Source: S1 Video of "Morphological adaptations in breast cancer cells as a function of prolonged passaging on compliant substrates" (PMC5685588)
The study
The authors culture human breast cancer cell lines on collagen-coated polyacrylamide gels of different stiffness (1 or 103 kPa) or on standard rigid tissue culture plastic (TCP, about 3 GPa). They ask whether the surface on which cells were previously grown affects how they behave on a given surface.

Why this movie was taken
It is the rigid-surface control. MDA-MB-231 cells grown on TCP were harvested with trypsin and seeded onto the control surface; for live imaging, the methods say this was a collagen-coated glass coverslip, although the caption says TCP. The cells are unlabelled: there is no fluorescent marker, only transmitted light (called brightfield in the methods; the frames look like phase contrast). One field, 20X objective, starting immediately after seeding. The methods give one image every 15 s for 5 h; this file has only 27 frames, so the interval between them and the total time covered are not known. There is no clock or scale bar in the frames shown.

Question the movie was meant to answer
What happens to the shape and area of the cells over time after seeding on a rigid surface, and when?

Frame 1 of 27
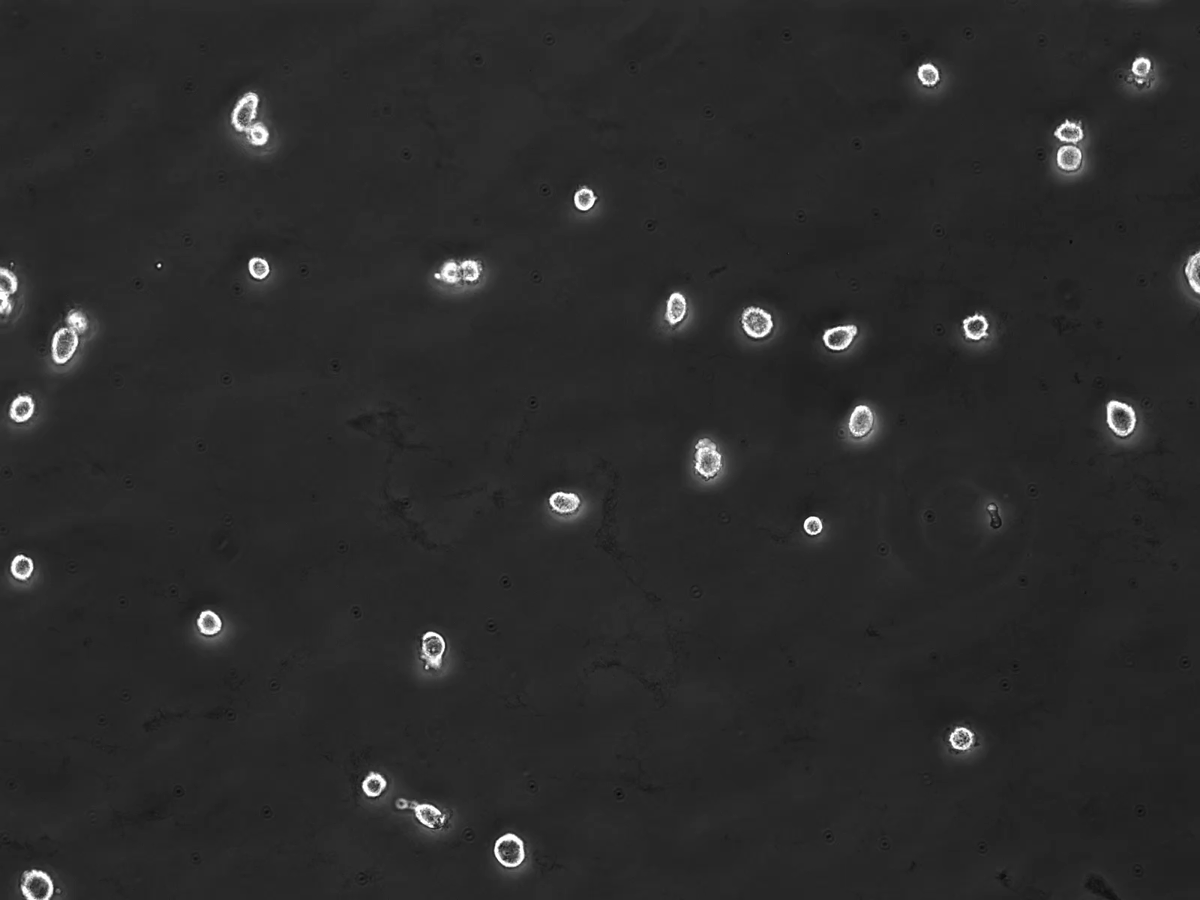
These MDA-MB-231 breast cancer cells have just lost their old attachments to trypsin and now have to rebuild them on a rigid, collagen-coated surface. In other work on adherent cells, integrins bind collagen and cluster, and talin and vinculin link them to actin. Arp2/3-driven actin polymerisation then pushes out a thin lamella, while myosin II pulls on the adhesions. A rigid surface resists that pull, which strengthens the adhesions and favours a large spread area. The experiment asks when these cells leave the round state and what shape they then take.

At this point almost none has spread. The cells are compact and round to oval, thick enough to give strong phase halos, and none shows a broad, flat lamella. Cortical tension probably still dominates their shape. Many have a knobbly or spiky outline, which fits blebs, microvilli or folds holding the spare membrane of a rounded cell, a reserve that spreading could draw on. A few are elongated or pointed at one end, perhaps from incomplete rounding or early protrusion. Most cells sit alone, so they will mainly meet collagen rather than neighbours; the few touching pairs may be undissociated cells, chance contacts or recent divisions. One small, dim, dumbbell-shaped body is probably a cell fragment. Whether any cell is already anchored cannot be judged from one frame.

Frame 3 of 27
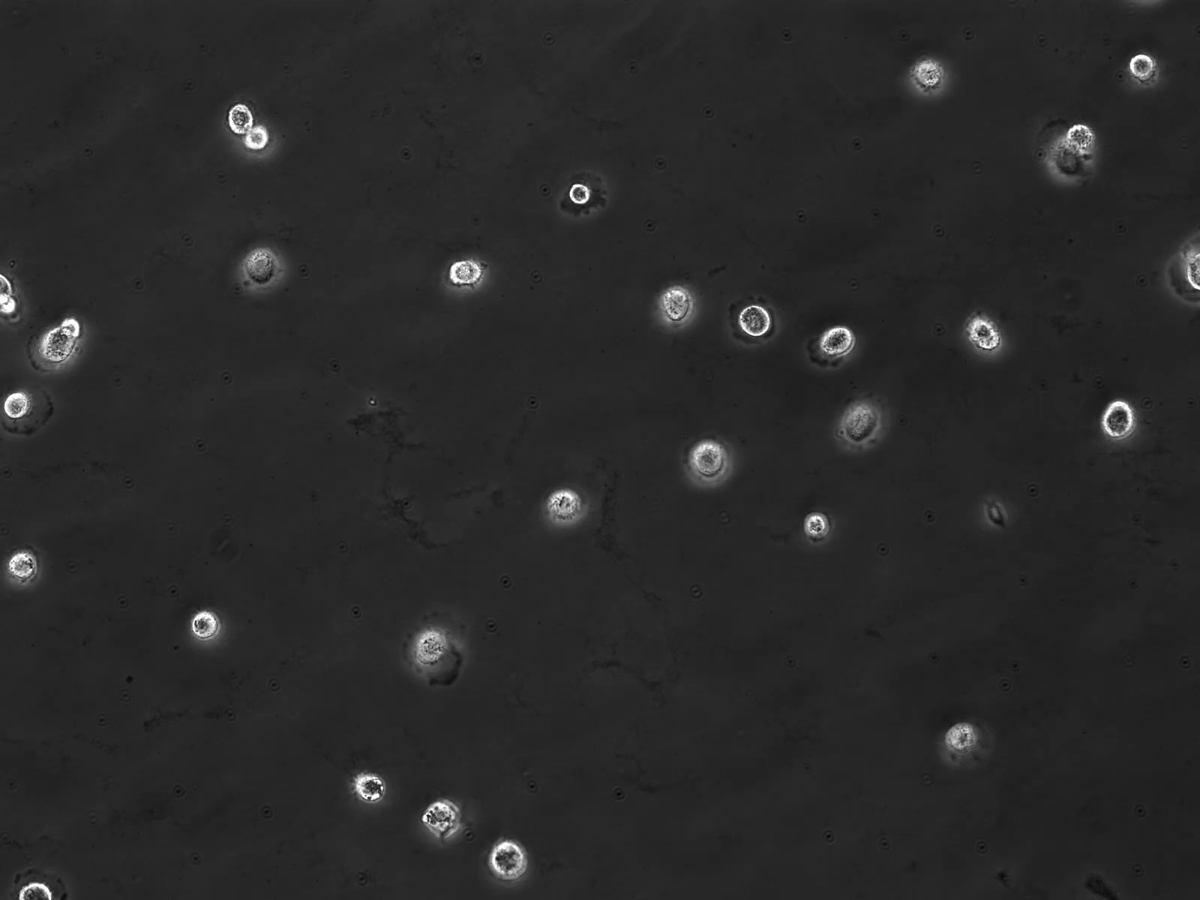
Many cells have now anchored to the collagen and begun to spread, but not in step. By the frame after seeding, a few were already flattening or extending a thin skirt of lamella, and more have joined since. In some, such as the cell near the left edge, the lamella fans out around a body that is still round and bright, so the edge is advancing before the body flattens. Others, including the lone cell below the upper-left pair, have lost their strong halo as the whole body thins and widens. Actin polymerisation against new integrin adhesions probably drives both.

Several knobbly outlines have smoothed, consistent with the cells using their membrane reserve. Most lamellae encircle the cell or favour one side, without a lasting long axis. Several initially elongated or tailed cells have rounded up, so their early shapes were more likely left over from detachment than protrusions. The upper-left pair remains compact, perhaps through later anchorage.

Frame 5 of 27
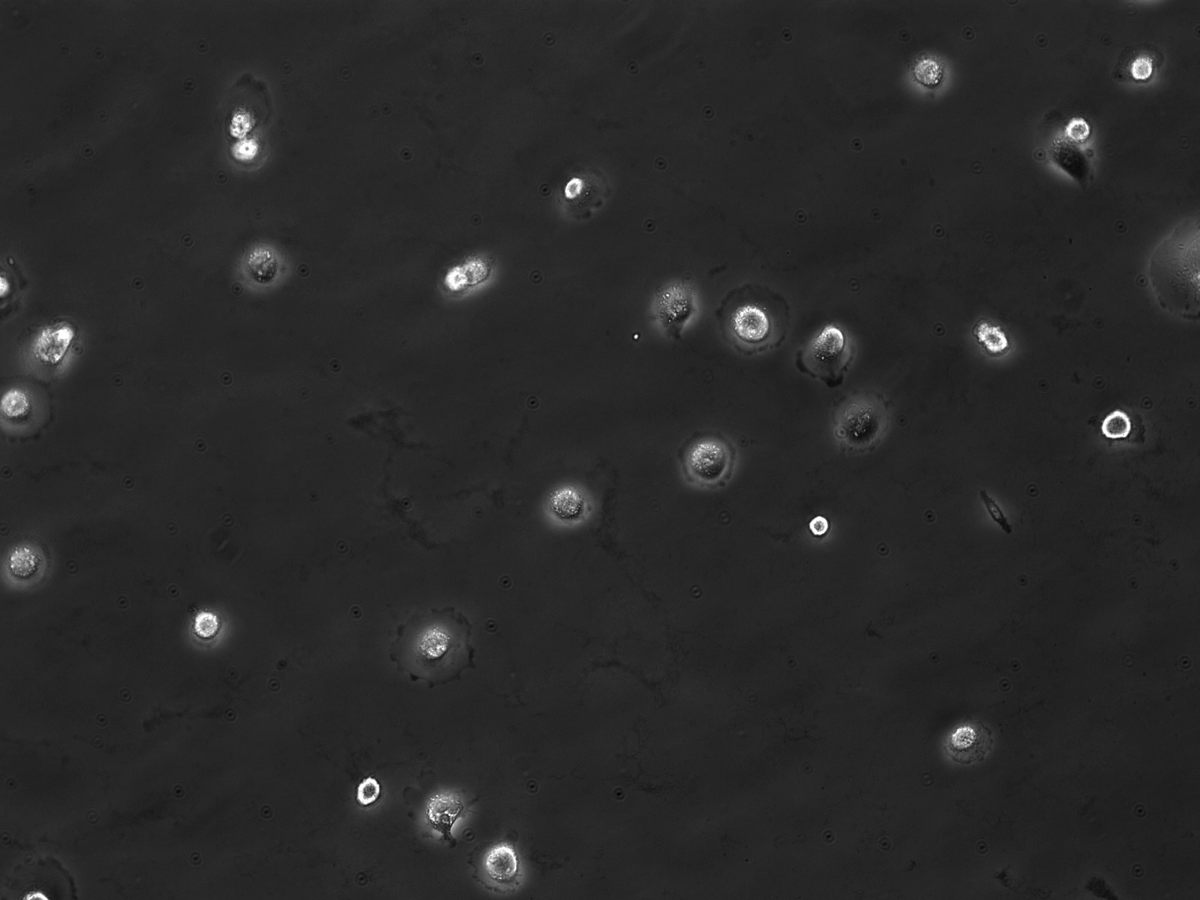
Spreading is now extending around the cell perimeter, and later starters are joining in. The large cell in the lower middle had patchy lamella on several sides with one broad fan, and these have merged into a ragged skirt all round, while one cell right of centre has widened its ring around a still-bright body. This fits new adhesions forming around the rim as actin pushes it outward, with the thick centre flattening later. The cell at the right edge has gone furthest, becoming a broad, thin disc with little halo. The upper-left pair has also begun, the upper cell sending its lamella away from its partner, so late anchorage fits.

The small upper-centre cell has a wide, faint lamella with its bright body off to one side; it and a few dark-pointed cells look lopsided, but whether this is lasting polarity is unclear. Several small, bright cells have not spread. One of them, right of centre, had begun to widen and lose its halo by frame 4 but is compact again, so early contact does not guarantee a stable hold.

The dim body I called a fragment has stretched into a thin spindle; it is probably attached with a working cytoskeleton, and may be a small cell.

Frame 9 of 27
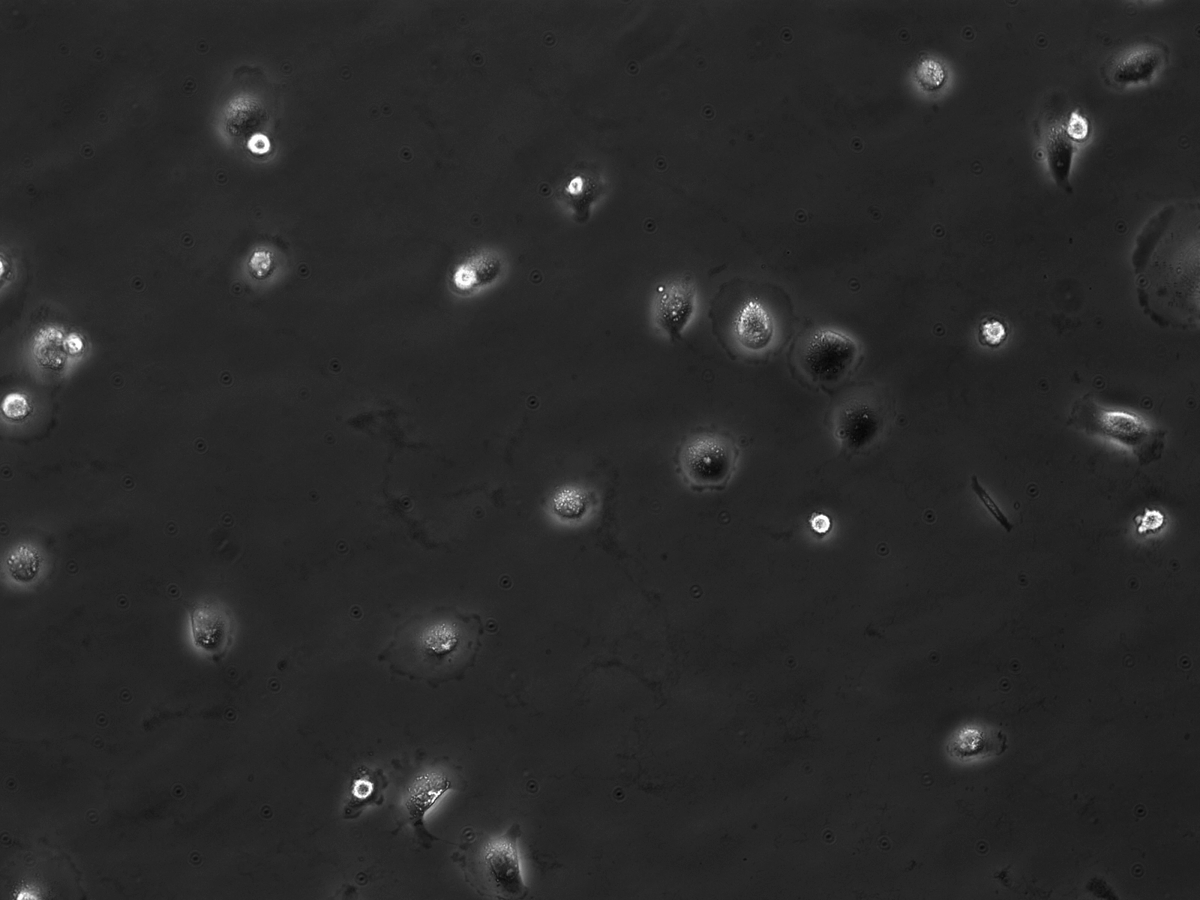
Spreading now reaches the thick cell bodies, and some cells are breaking their round symmetry. The cell above the thin spindle's right side went from a bright ring to a long, flat cell with lamellae at both ends. Its body lengthened along that axis as it thinned, probably because adhesions at opposite ends bear actomyosin tension. Below, two neighbours have gained straight or concave sides between protruding corners, which fits tension along the edge between anchored points.

Early lopsidedness was not always lasting polarity: one cell right of centre lost its dark point and widened into a broad disc, while the tapered cell at upper right blunted, then drew out a point again.

Timing still varies. In the upper-left pair one partner flattened while the other stayed round, so they share a site but not a schedule. A blebby cell newly present near the right edge probably settled late from suspension, so part of the asynchrony may reflect landing time.

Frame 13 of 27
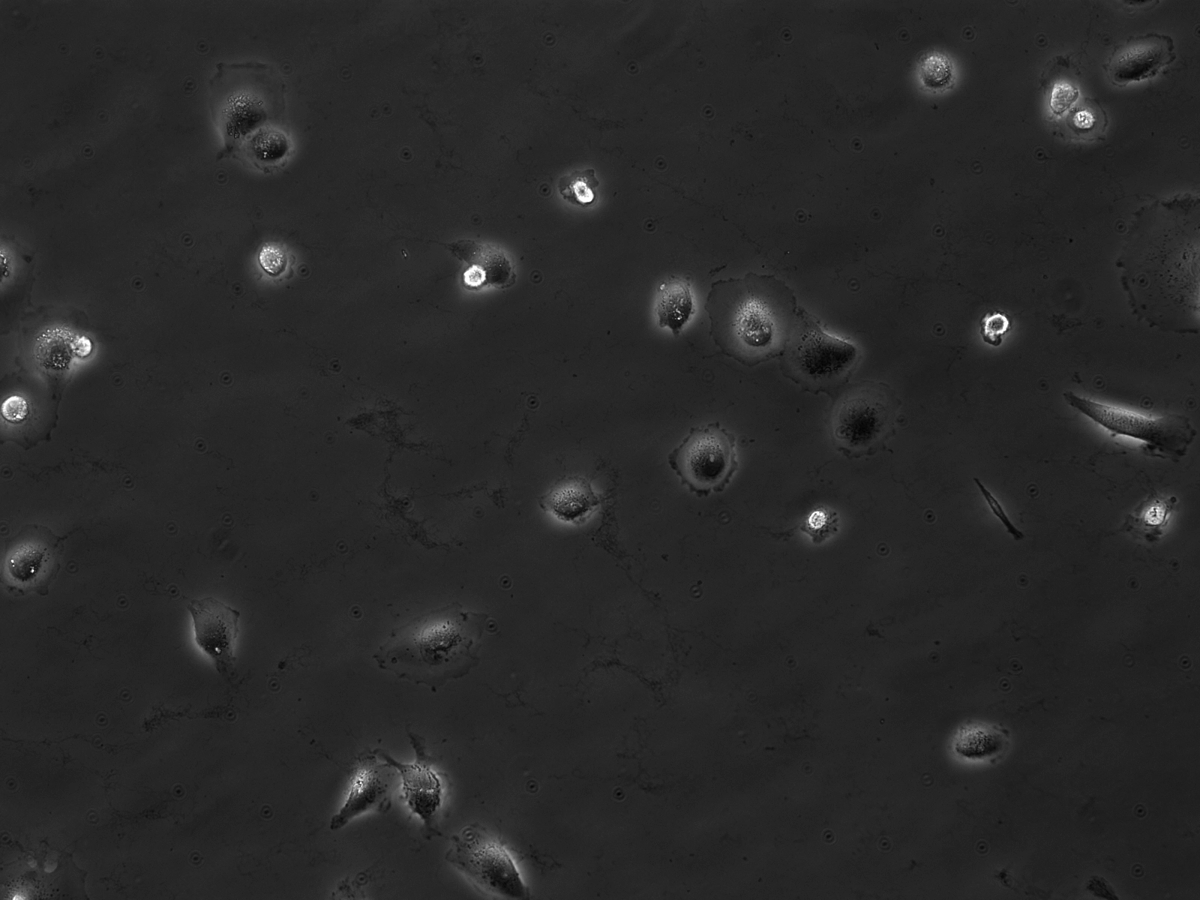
The population is now diverging: some cells are converting spread area into a long axis, while others stay as radial discs. The long cell near the right edge shows front-rear polarity most clearly. Its narrow end held its place while the broad lamella at the other end advanced, probably because actin assembly concentrated there as the old adhesions kept the rear anchored. The bottom group has also become tapered or angular, including a formerly bright, round cell that is now a flat spindle.

Once started, body flattening can be quick: the round partner in the upper-left pair stayed bright through frame 10, then had widened by the next frame. The late arrival at right now has a thin lamella, so it is following the same sequence on a delay.

Progress can reverse. The small upper-centre cell, one of the first to spread, gathered its wide lamella into points at frame 10 and now keeps only a narrow, ruffled rim around a bright, blebby body. The lone cell below the upper-left pair rounded up within a thin lamella, then began flattening again. The upper-right tapered cell lost its point and contracted into a bright body, just as its round partner sent out a skirt of lamella. Cortical contraction probably still competes with adhesion.

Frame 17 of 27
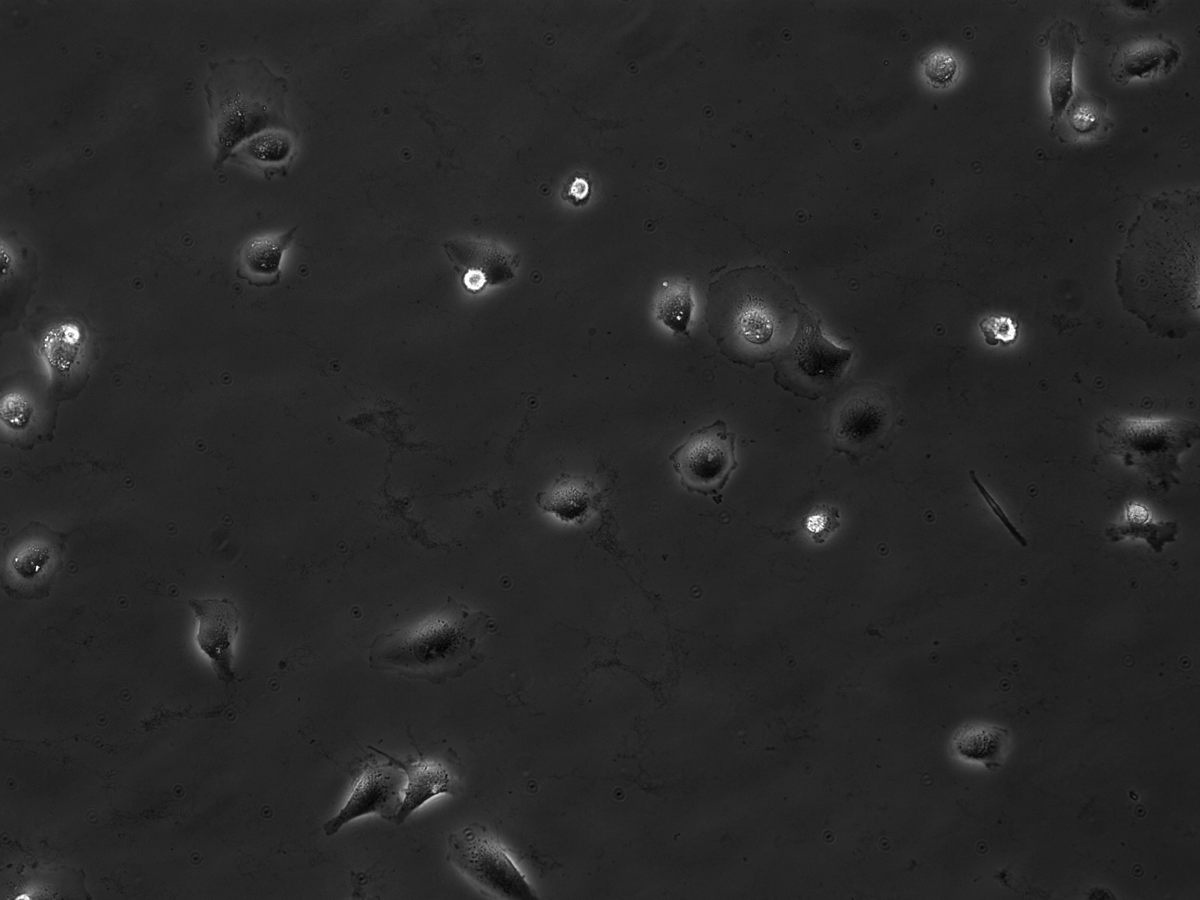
The cells are now breaking adhesions as well as making them, so a long axis can be lost and rebuilt. The polarised cell near the right edge kept its tail through frame 14. One frame later the tail had retracted and that end was thick and bright, probably because actomyosin tension outlasted the rear adhesions. By frame 16 the cell had pushed ragged lamella out of its former rear and along its lower side, so release did not simply let it follow its old front; it is now broad, with protrusion mainly along its lower side.

Elsewhere, polarity is being regained or newly set. In the upper-right touching pair, the cell that had lost its taper and contracted flattened within a frame, then lengthened into a spindle on a new axis, while its partner kept a thick body inside a round skirt. The lone cell below the upper-left pair flattened again before drawing out a point, and the late arrival concentrated its lamella on one side of a still-round body.

The discs right of centre and at the right edge kept their shape while their margins crept slightly outward, so area gain and polarisation still look separable. The small upper-centre cell went the other way: it lost nearly all its remaining lamella and is round and blebbing, so its early spreading has been undone.

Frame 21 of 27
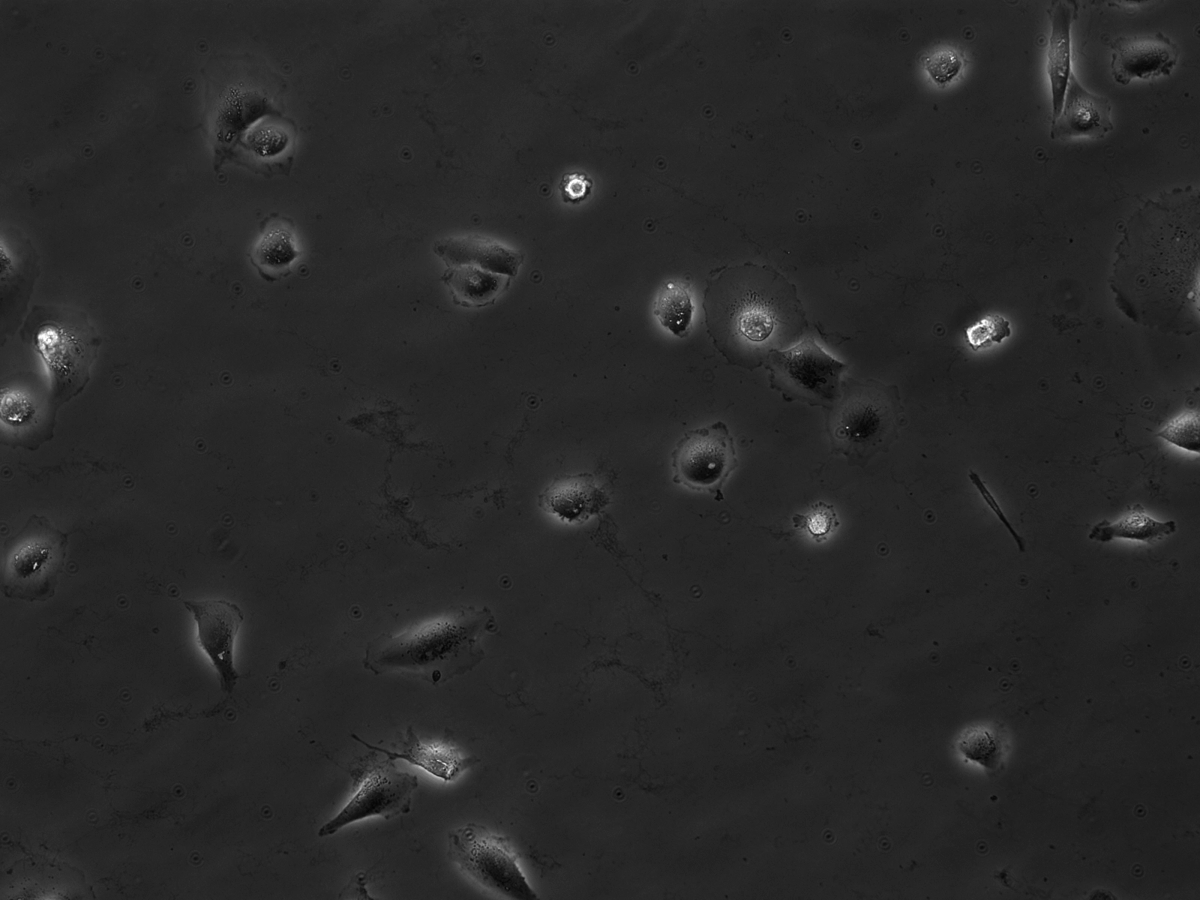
Contraction and protrusion keep alternating, and this turnover now carries one cell across the surface. The formerly polarised cell near the right edge withdrew its new lower lamella within a frame, thickened, then moved sideways almost out of the field, drawing out a pointed trailing end. Rear adhesions probably held while the hidden front pulled, so losing its tail earlier did not end its motility.

Late starters are still catching up. The round cell touching a flat neighbour at upper centre had no visible skirt until frame 19, when a ring of lamella appeared around its bright body; the ring widened in the next frame and the body was flat one frame later. It therefore repeated the early sequence, edge first and body second, and its long rounding was delay rather than inability to spread. The late arrival went from lamella on one side of a round body to a spindle with ruffled ends, suggesting that a flat disc stage is not required.

The lone cell below the upper-left pair again lost its point, briefly thickened around a new one and reflattened. A small bright cell at right shifted its protrusion from one side to the other, perhaps because its adhesions are not yet stable, while the large discs held. The small upper-centre cell keeps changing its blebs without respreading.

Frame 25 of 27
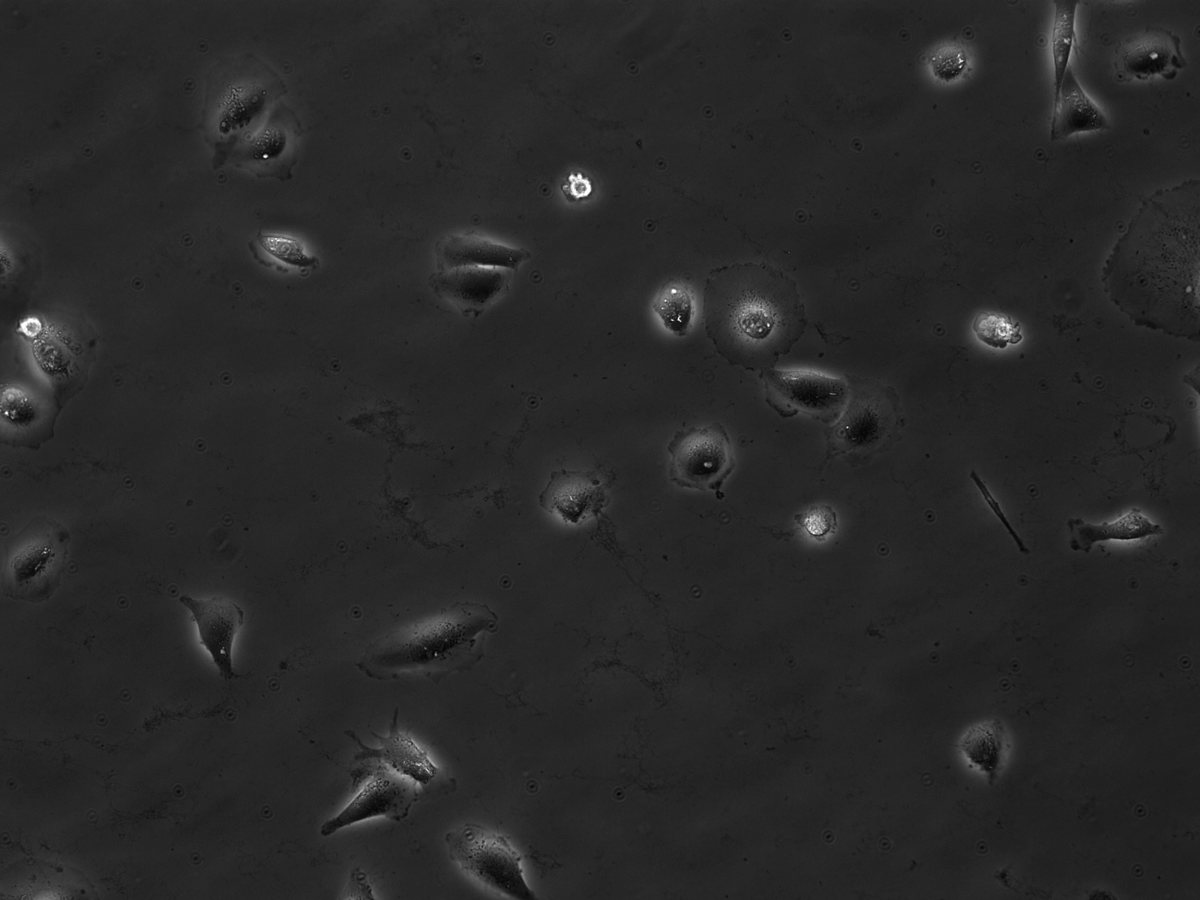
The cells are now mostly remodelling and moving rather than gaining area. The lone cell below the upper-left pair drew out a point, then contracted into a bright oval with a thin tail. It re-extended at both ends along that tail's axis and is now a narrow spindle with lamella along one flank. A surviving adhesion at the tail probably gave the contraction a direction.

The late arrival has gone from lengthening to migrating: its broad end advanced and its rear followed, so adhesion and release are coordinated. The polarised cell at the right edge has nearly left the field, with faint strands outlining where its body and tail lay, probably retraction fibres.

Between the two discs right of centre, the angular cell withdrew its corners and became a smooth oval, leaving a few strands where one corner had been. The bright body on the flat left-edge cell moved to that cell's margin and rounded up. It was already a separate round body touching that cell in frame 1, so it is probably a small cell or dying body carried on a spread neighbour. The small bright cell at right has lost its bright ring and broadened into a lumpy, lobed body, which could be the start of flattening or swelling with large blebs. The large discs hold and the small upper-centre cell stays round and blebbing, so these differences persist.

